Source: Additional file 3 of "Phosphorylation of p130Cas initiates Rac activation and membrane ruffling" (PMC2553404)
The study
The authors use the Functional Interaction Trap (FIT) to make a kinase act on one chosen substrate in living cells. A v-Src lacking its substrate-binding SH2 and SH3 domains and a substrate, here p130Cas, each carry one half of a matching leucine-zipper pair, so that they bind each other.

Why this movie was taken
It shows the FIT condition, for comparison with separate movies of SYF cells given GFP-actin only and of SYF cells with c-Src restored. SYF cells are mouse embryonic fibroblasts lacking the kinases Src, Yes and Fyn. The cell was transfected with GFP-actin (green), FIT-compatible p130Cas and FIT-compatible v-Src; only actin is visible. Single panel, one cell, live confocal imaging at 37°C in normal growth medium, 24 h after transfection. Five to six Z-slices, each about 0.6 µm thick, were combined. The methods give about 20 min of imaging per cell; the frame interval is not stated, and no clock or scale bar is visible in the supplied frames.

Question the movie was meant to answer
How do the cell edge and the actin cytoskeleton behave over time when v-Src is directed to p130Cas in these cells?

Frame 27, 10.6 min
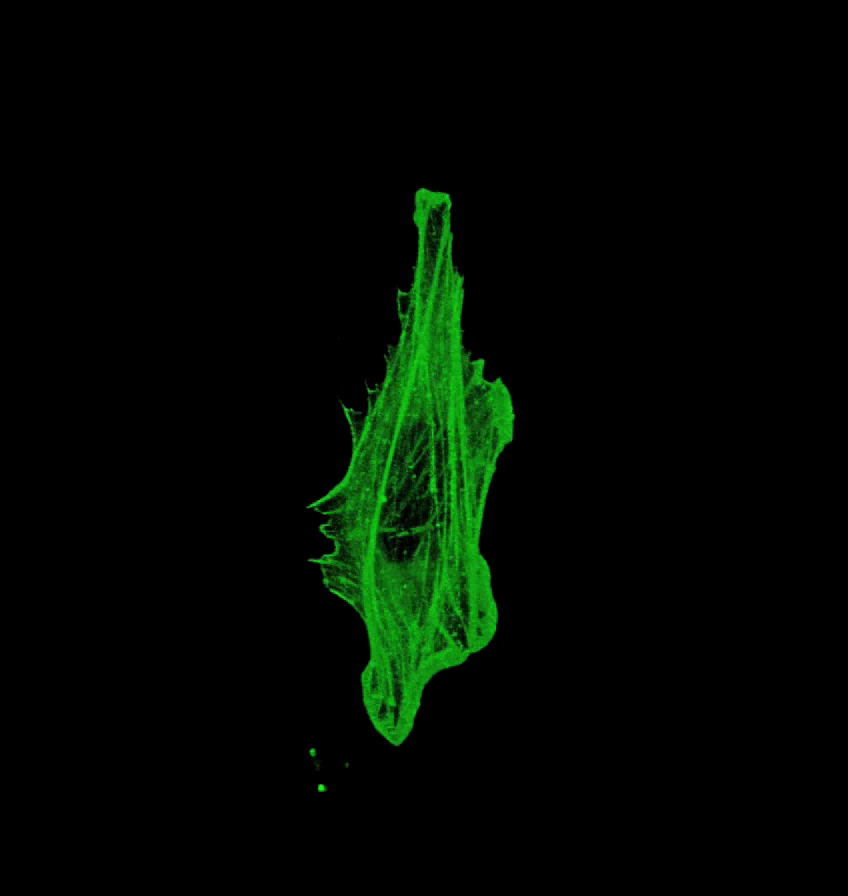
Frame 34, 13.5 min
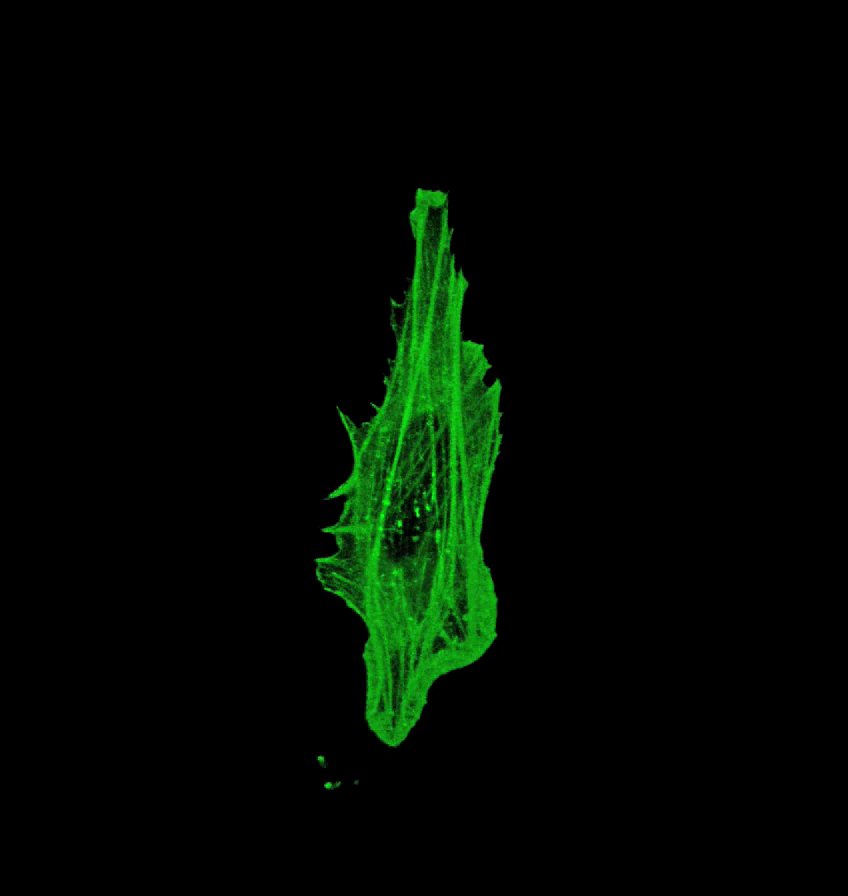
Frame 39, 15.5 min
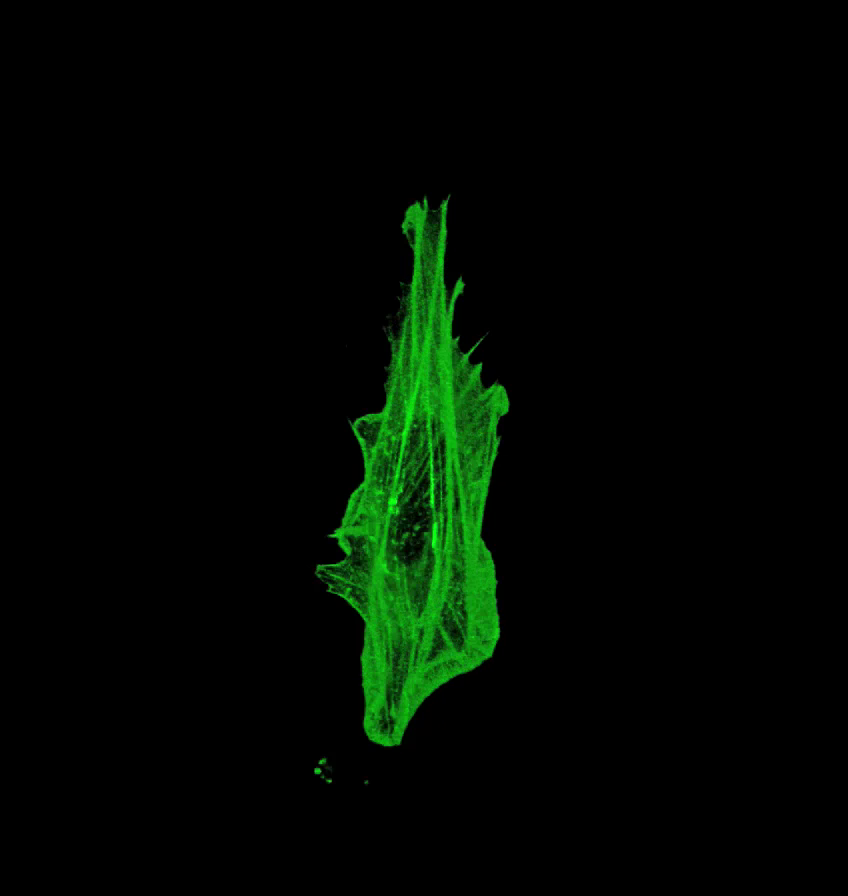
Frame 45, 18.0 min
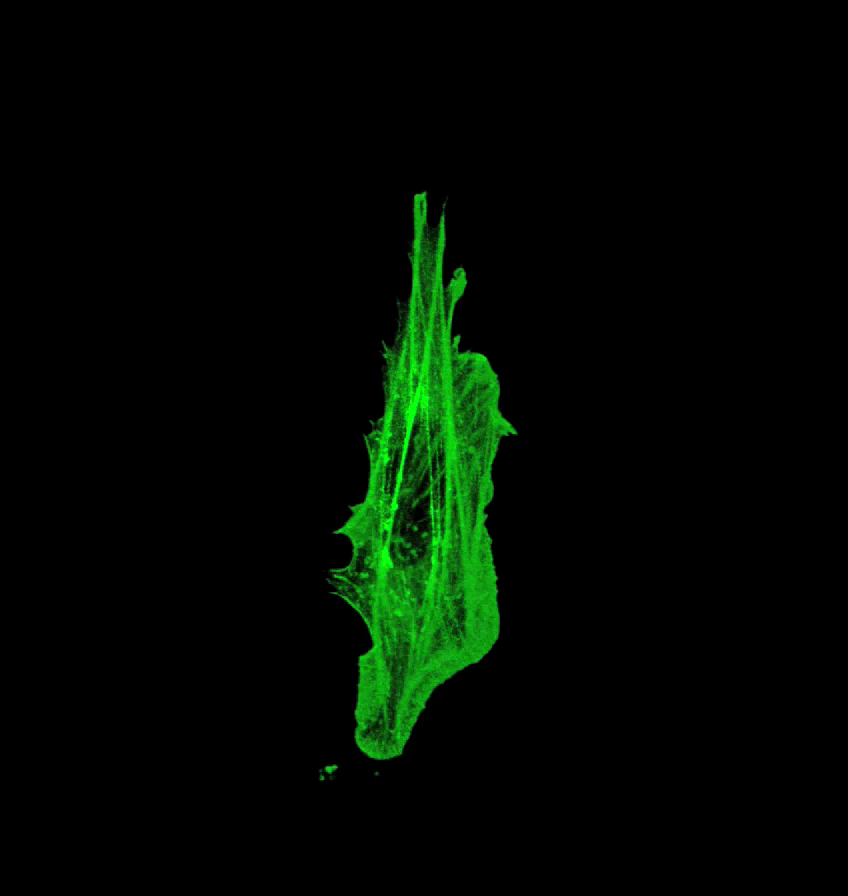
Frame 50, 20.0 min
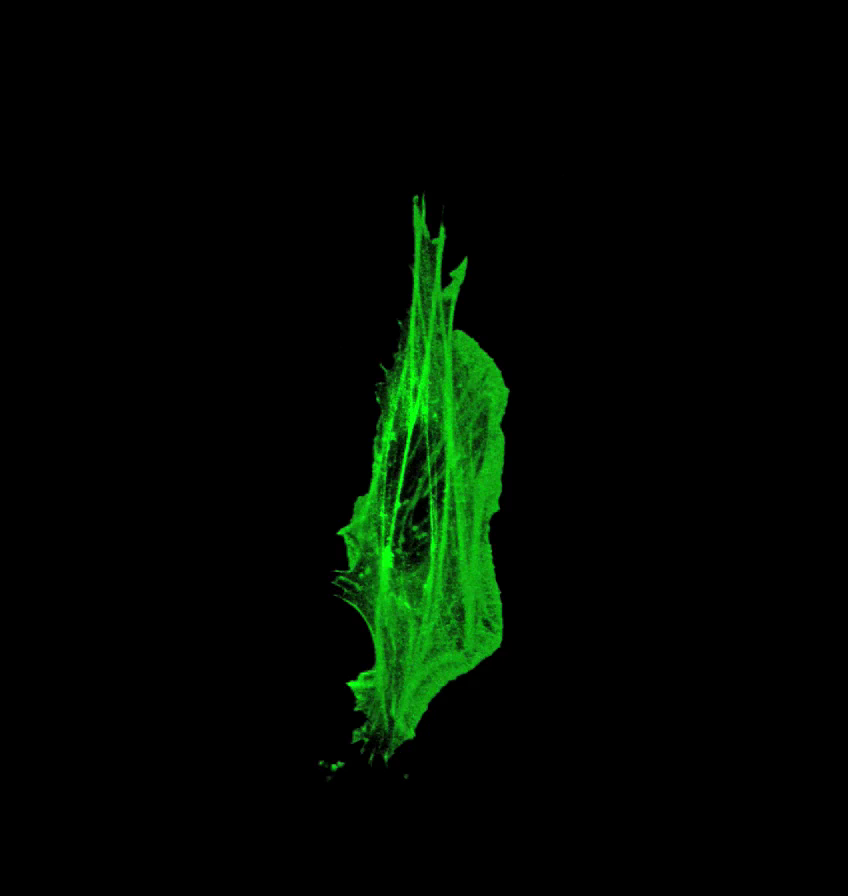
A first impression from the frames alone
Flanking fibers converge and narrow the nuclear region after the spiky-side anchor slips. Seen: the spiky-side fiber drifts toward its own flank early, stays put around 11-13 min, then moves back toward the nucleus from about 13.5 min, just after the largest spike gives way. The fiber on the other side does not move back with it, so the actin-poor gap between them becomes clearly narrower by 20 min and the fibers brighten where they meet. Field drift cannot explain a change in relative spacing. Inference: the spike adhesion balanced lateral tension on this fiber; losing it lets the fiber swing inward, perhaps squeezing the nucleus. Stress fibers pressing on nuclei is established elsewhere; the nucleus is not labelled here.

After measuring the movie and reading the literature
Actin cable jumps inward when edge grip slips
In one cell, when a gripping spike at the edge let go, the nearby actin cable jumped inward within two frames, but the gap between the two cables beside the nucleus had already been closing for about eight minutes, so the slip is not the main reason it narrows.

The finding joins two claims: the fibres beside the nucleus converge, and they do so because a spike on the left margin lost its grip. The first holds in this one cell; the second is only partly right. Cause cannot be tested here, because neither nucleus, adhesions nor force was recorded.

Convergence is real. The fibres are continuous in kymographs, and their mean spacing at four nuclear levels falls from 57 to 26 px. The actin-poor zone also becomes thinner, though puncta and overlying fibres disturb its outline.

The timing does not fit the slip as the main cause. Spacing is steady until about frame 12, then falls at 0.76 px per frame, and half of the narrowing is done by frame 33, the last frame before the slip. After a faster spell (1.37 px per frame, frames 33-39) the rate returns to 0.75. Extending the earlier trend predicts 28.4 px at the end; 25.6 was observed. The slip therefore adds about 3 px to a 31 px change. The right fibre had already moved inward about 14 px by frame 28, and the brightening where the fibres meet was largely complete.

There is still a real mechanical event. The spike tip jumps 17 and 16 px at frames 34 and 35, and the left fibre takes its two largest inward steps, 2.3 and 1.3 px, in those frames. Phase correlation agrees at the level of the spike, while distant blocks hardly move, so drift is excluded. It does not show the step in the upper and lower fibre blocks, so the swing is firm only near the spike.

It is not a general rule. Of ten edge-loss events checked, three showed a clear displacement: this one, a mainly lengthwise slip of the right bundle at frame 38, and a lengthwise slip in a wild-type cell. The largest loss in this cell, at frame 10, gave no inward step. That the spike held lateral load on this fibre is a reasonable inference from one event.

The slow convergence is best explained by reshaping of an elongated cell: end retraction near frames 9-11, retreat of the right margin, and downward movement of the dark zone. One detail is left over: before the slip the left fibre moves inward while its neighbouring edge moves outward. Boundary-driven shaping, as argued in PMC8730821, fits the late phase better than this early one; that source also doubts that straight fibres squeeze nuclei.

The passages read in the source paper report only ruffling, lamellipodia and actin reorganization for this movie, and Figures 3 and 4 are fixed cells. The step is an ordinary, well-timed example of tension release. Squeezing of the nucleus is not demonstrated.

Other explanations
1. Stage or field drift. For: nothing. Against: at f34-35 only the left-middle region moves. <2%.
2. Focal-plane change or projection of different fibres. For: fibres and puncta appear over the dark zone; early frames change sharpness. Against: fibres are continuous in kymographs, focus proxy flat after f10. About 15% for part of the dark-zone shrinkage, <3% for the step.
3. Dark zone sliding past fixed rows between oblique fibres. For: its centre moves down about 35-40 px; top rows close first. Against: spacing also falls at y=520 (62.7 to 38.7 px), where the right track is less certain. Contributes; share not measured.
4. Common cause: contraction loads both spike and fibre. For: the fibre speeds up from f30, before the slip; a piece of margin is lost at f31 (edge at y=505, 308 to 330). Against: the step is confined to the slip frames. About 25%, mainly for the acceleration.
5. Boundary-driven nuclear narrowing. For: after the slip the left edge (y=460) moves in, 348 to 372. Against: at f13-33 it moved OUT (360 to 348) while its fibre moved in (385 to 393). About 40%, late phase only.
6. Effect of directed p130Cas phosphorylation. For: it could raise adhesion turnover. Against: one fibre slip also in a wild-type cell. One cell; untestable here.

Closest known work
Nearest paper opened: PMC8730821 (Viscous shaping of the compliant cell nucleus; passages). Same: it reviews stress fibres pressing on nuclei in elongated cells as a standing model, and reports nuclear boundaries moving with the adjacent cell boundary. Differs: it argues that straight fibres are unlikely to squeeze the nucleus and that stress-fibre ablation gave no nuclear expansion; no spontaneous spike slip with a fibre step in the passages read. Left as new: one timed example of a fibre step at a spike slip, and fibre convergence while the adjacent edge moves outward.
Not opened: PMC9309011 (its entry in a check cites Versaevel et al. 2012, Nat Commun 3:671; lateral nuclear compression by fibres there is from memory, a lead only). Abstract only: PMC4177564 (cell spreading and nuclear shape), PMC5730574 (apical cables and nuclear morphology in MEFs), PMC7463699 (fibroblast rear and nucleus position); none of these abstracts describes a spontaneous release event.
Recoil of a loaded fibre after loss of an attachment is established general knowledge; checks did not return a paper showing this exact event.

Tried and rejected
The first tracker jumped ridges on right-hand rows 430, 505 and 520 and was replaced by way-point tracking; headline spacing uses only rows 445-490, and right tracks at 505-535 remain uncertain. Long-chord fibre bow was too noisy because the follower jumped fibres. Nuclear shadow in other movies: in S1 the minor axis also fell, 102 to 86-88 px (looser threshold) and 95 to about 67-73 px (tighter), with median brightness falling at the same time, so S1 is not a clean negative control; in S2 and S4 the threshold leaks; S5 has no clear shadow. By eye S1 and S4 keep wide shadows, but this is not a measurement. Release scan: 6 of 7 events tested in S1, S4 and S5 gave no inward displacement beyond the immediate neighbourhood that stood out from other frames; two near blocks gave large opposite-sign shifts (-13.9, -21.2 px) that look like registration failures. I did not check by eye whether those events were true adhesion releases, ruffles or debris. Most of the 28 scan events in the main movie were not tested one by one.

